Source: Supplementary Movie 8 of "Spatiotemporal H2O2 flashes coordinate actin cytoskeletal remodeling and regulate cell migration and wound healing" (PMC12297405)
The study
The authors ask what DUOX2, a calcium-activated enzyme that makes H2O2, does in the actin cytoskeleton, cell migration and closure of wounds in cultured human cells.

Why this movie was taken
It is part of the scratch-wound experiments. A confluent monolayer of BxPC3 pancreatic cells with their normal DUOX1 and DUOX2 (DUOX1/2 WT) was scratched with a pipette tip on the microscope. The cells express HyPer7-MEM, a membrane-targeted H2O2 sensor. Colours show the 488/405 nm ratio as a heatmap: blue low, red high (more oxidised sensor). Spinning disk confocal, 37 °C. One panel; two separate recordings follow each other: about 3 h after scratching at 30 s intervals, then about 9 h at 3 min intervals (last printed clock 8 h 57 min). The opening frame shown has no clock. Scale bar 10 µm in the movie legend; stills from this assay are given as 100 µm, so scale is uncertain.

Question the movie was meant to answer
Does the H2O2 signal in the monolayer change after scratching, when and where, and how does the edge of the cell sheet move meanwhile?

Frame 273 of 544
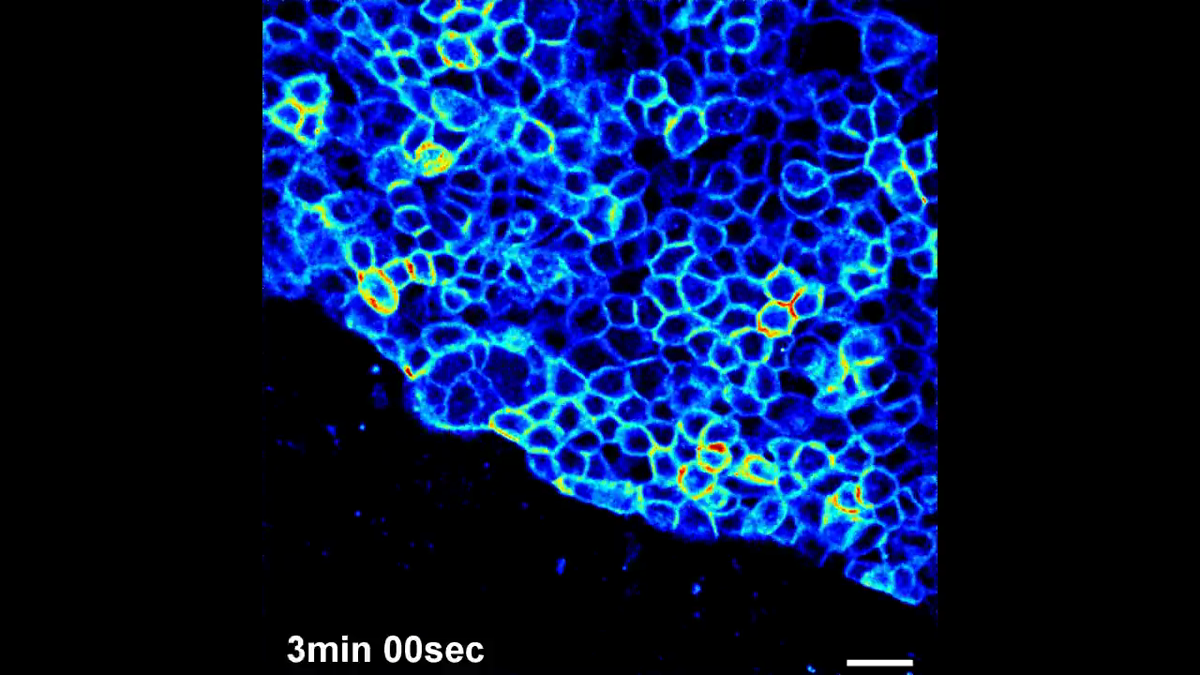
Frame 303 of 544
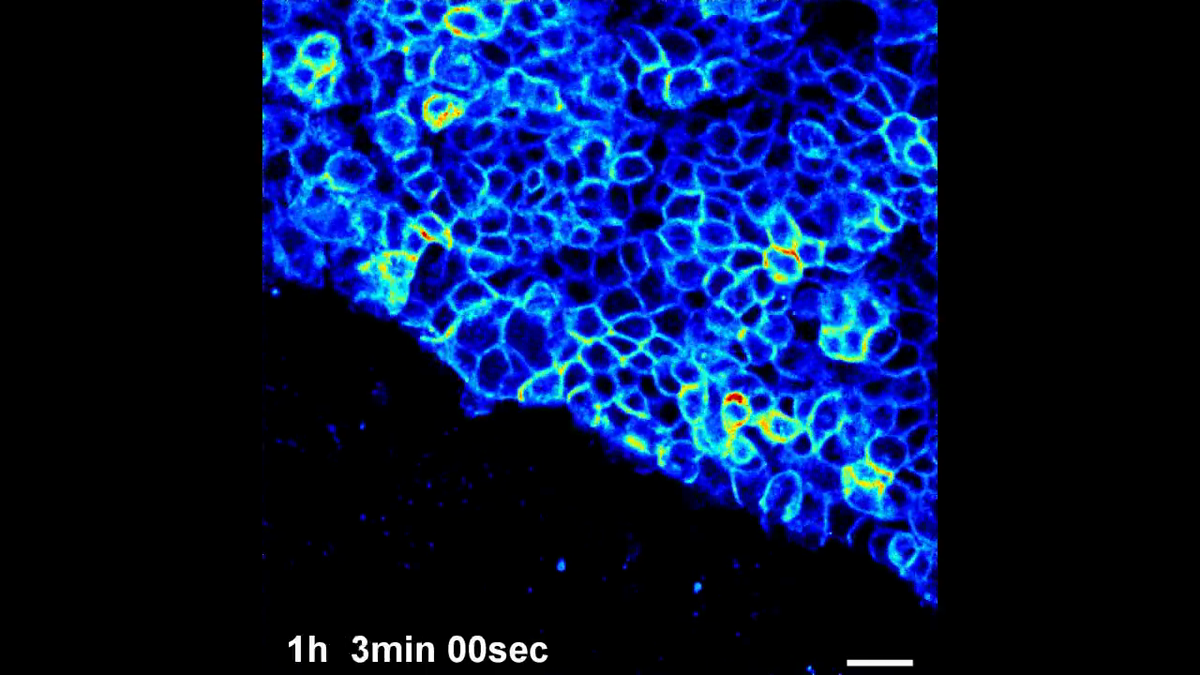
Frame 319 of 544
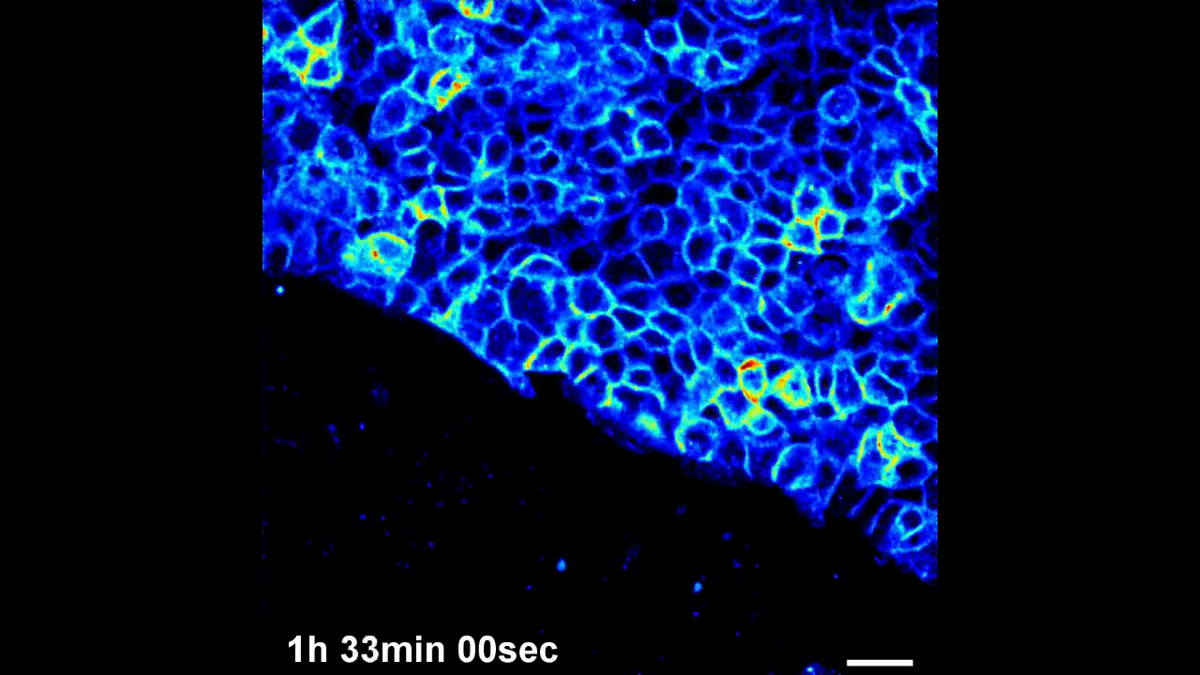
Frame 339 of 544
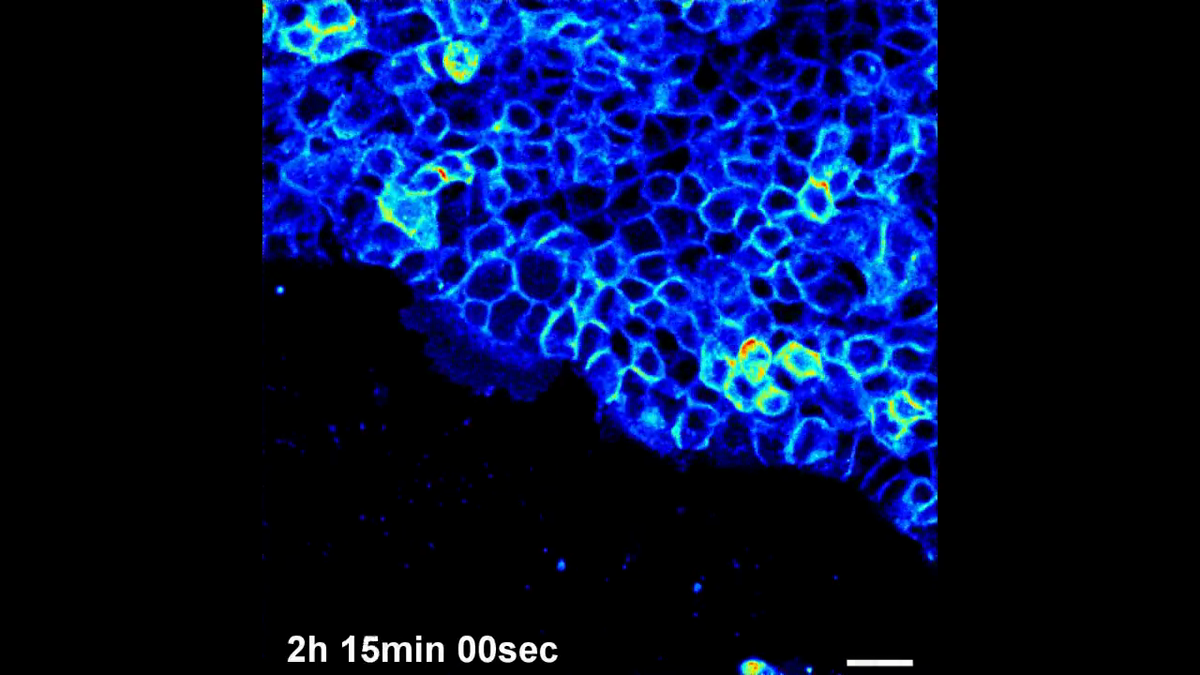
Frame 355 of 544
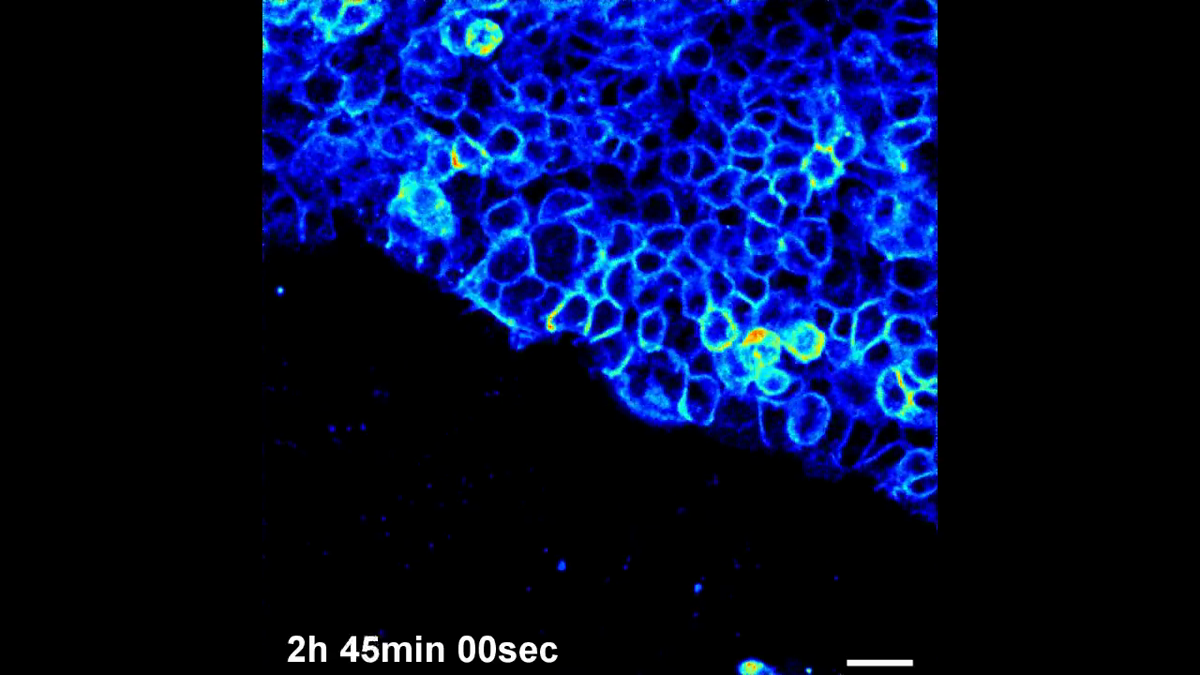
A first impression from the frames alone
The sheet does not retrace its path: it recoils and returns along a loop, and left tissue converges sideways toward the leaders. Seen: the deep-to-gap position of the cap, leaders and cluster nearly returns to its start, but the cap and deep round cell end clearly farther right, roughly three to four ordinary cell widths by eye. The leaders and cluster shift right by only about one. The rightward drift continues through both recoil and advance while debris in the gap stays fixed, so stage drift does not explain it. Inference: recoil and closure are not one reversible elastic stretch. A tangential flow converges on the leader region and may feed cells to it. The notes describe only motion toward and away from the gap.

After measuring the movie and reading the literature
Wounded cell sheet returns sideways, not straight back
In one film of a scratched pancreatic cell sheet, the cells pulled almost straight back from the gap, but on returning they also slid along the wound edge, more on the left than on the right, so they came back to a different place from where they started.

First, what is missing. The oblique return rests on one field. The only other wild-type field tracked, Movie 7, slides along its edge during recoil instead, and its return was not captured. Cell counts at the leaders, forces and wound geometry outside the field were not measured.

The scratched BxPC3 sheet first withdraws from the gap and then returns. I removed duplicate frames and followed the sheet by chained optical flow, checked against the pictures. Gap debris stays within about 3 px, so the microscope did not drift. All 10 landmarks end to the right: the cap by 118-129 px, nearly four widths of a 32 px cell, the leaders by 79-89 px, the cluster by 44-59 px. The first reader's estimate holds for the left but is too small for the leaders. The shift falls from left to right. An affine fit to 1,719 of 3,023 tracks gives 13% shortening along x, 28% lengthening along y and 2.5 degrees of rotation, so it is not a rigid shift.

The timing differs from the claim. The edge is tilted about 22 degrees, so motion straight back looks rightward. Resolved on that axis, recoil at 4.45 h is 130-196 px backwards and -26 to +2 px sideways. During the return the sheet slides along the edge, reaching +118 px on the left, +81 at the leaders and +35 on the right. The right-hand value depends on the axis, and in image x 4 of 11 bins drift slightly left during return.

Thus cells do not retrace their path here. Whether leaders draw cells in is not shown: the leaders move too, and the gradient is flat across them and steep on both sides. A flattening left margin, cells entering from the left and a hole behind them suggest steering by edge shape and outside tissue. That is inference.

In Movie 7, spots in the wild-type sheet move 64-76 px back and 31-62 px along the image vertical by about 10 h, while gap debris moves 6 px; the left side is uneven. In the knockout the near edges close by 37-64 px with 9-14 px of vertical motion, and deeper spots move 4-5 px vertically. One field of each cannot show a DUOX effect.

The paper passages and figures read report front speed, width and area, not motion along the edge; Fig. 7 was not opened as an image. Perpendicular recoil is known (PMC3167843). What remains is a modest new case needing many wells.

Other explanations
1. Stage drift or rigid motion: debris fixed and displacement depends on position; under 0.02.
2. Oblique image axes only: explains nearly all lateral motion in recoil, but not the left-hand return. True for half of the reader's statement.
3. Leaders attract or are fed by left tissue: for, the left landmarks gain about 40 px on the leaders. Against, leaders gain about as much on the cluster, and the gradient is not centred on them. Whole-field median basin area (803 to 813 px2) says nothing local, so feeding is untested. About 0.12.
4. Pull or push from unseen geometry, or closing of the left bay: fits the entering cells and rear hole; cannot be tested here. About 0.5, a form of the best explanation.
5. Late cap is another cell: the same red junction beside the same bright cell is seen in successive frames; under 0.05.
6. Sliding needs DUOX: Movie 7 WT slides and KO hardly does, but n is 1 against 1, KO also lacks the retraction, and in WT the sliding is in the other phase. About 0.1.

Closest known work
Nearest opened: PMC3167843 (passages): an epithelial sheet retracts perpendicular to a new wound, by PIV, over many cell diameters. Same: the recoil phase. Different: the passages read do not cover an oblique return.
PMC12297405 (source, opened in passages): same retraction and reversal, no along-edge component.
PMC11023636 (passages): PIEZO1 raises edge retraction and lowers coordinated direction in keratinocytes; its model assumes balanced cell flux at the side borders. Here one field has net along-edge motion.
Abstracts only, not opened: PMC6110746 (followers and leader emergence), PMC4510701 and PMC12527913 (edge geometry and curvature in closure), PMC3591275 (stochastic, neighbour-aligned motion at a free MDCK edge).
Left as new: in one field, cell tracks showing near-perpendicular recoil and an oblique, sheared return. Not found in ten searches, which is a limited search.

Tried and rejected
Against my reading: (a) Movie 7 WT slides during recoil, not return, and later flow tracks change by only a few px to about 15 px, so its return was not tested. (b) Its left side is mixed: near-edge vertical motion -52, -21 and +11 px from top to bottom; spot IQR -44 to -1 px. The right side is more uniform (-52 to -80 px). These are image-axis values with no correction for margin tilt. (c) In the main movie the right-hand slide depends on the chosen axis, and 4 of 11 bins drift slightly left in image x on return.
TV-L1 flow on Movie 7 KO gave wrong-signed motion near the edge. Template tracking of dark spots replaced it and found inward closure on both KO sides. A first Movie 7 run returned nothing. First 3 h recording: 7 points; 4 near-edge points +31 to +59 in x and -42 to -88 in y; not resolved on its margin and no return. Movie 9 is too short or single cells; Movie 10 was viewed, not tracked.
Needed but not run: per-position local-margin decomposition, cell counts near the leaders, traction, several WT and KO fields.

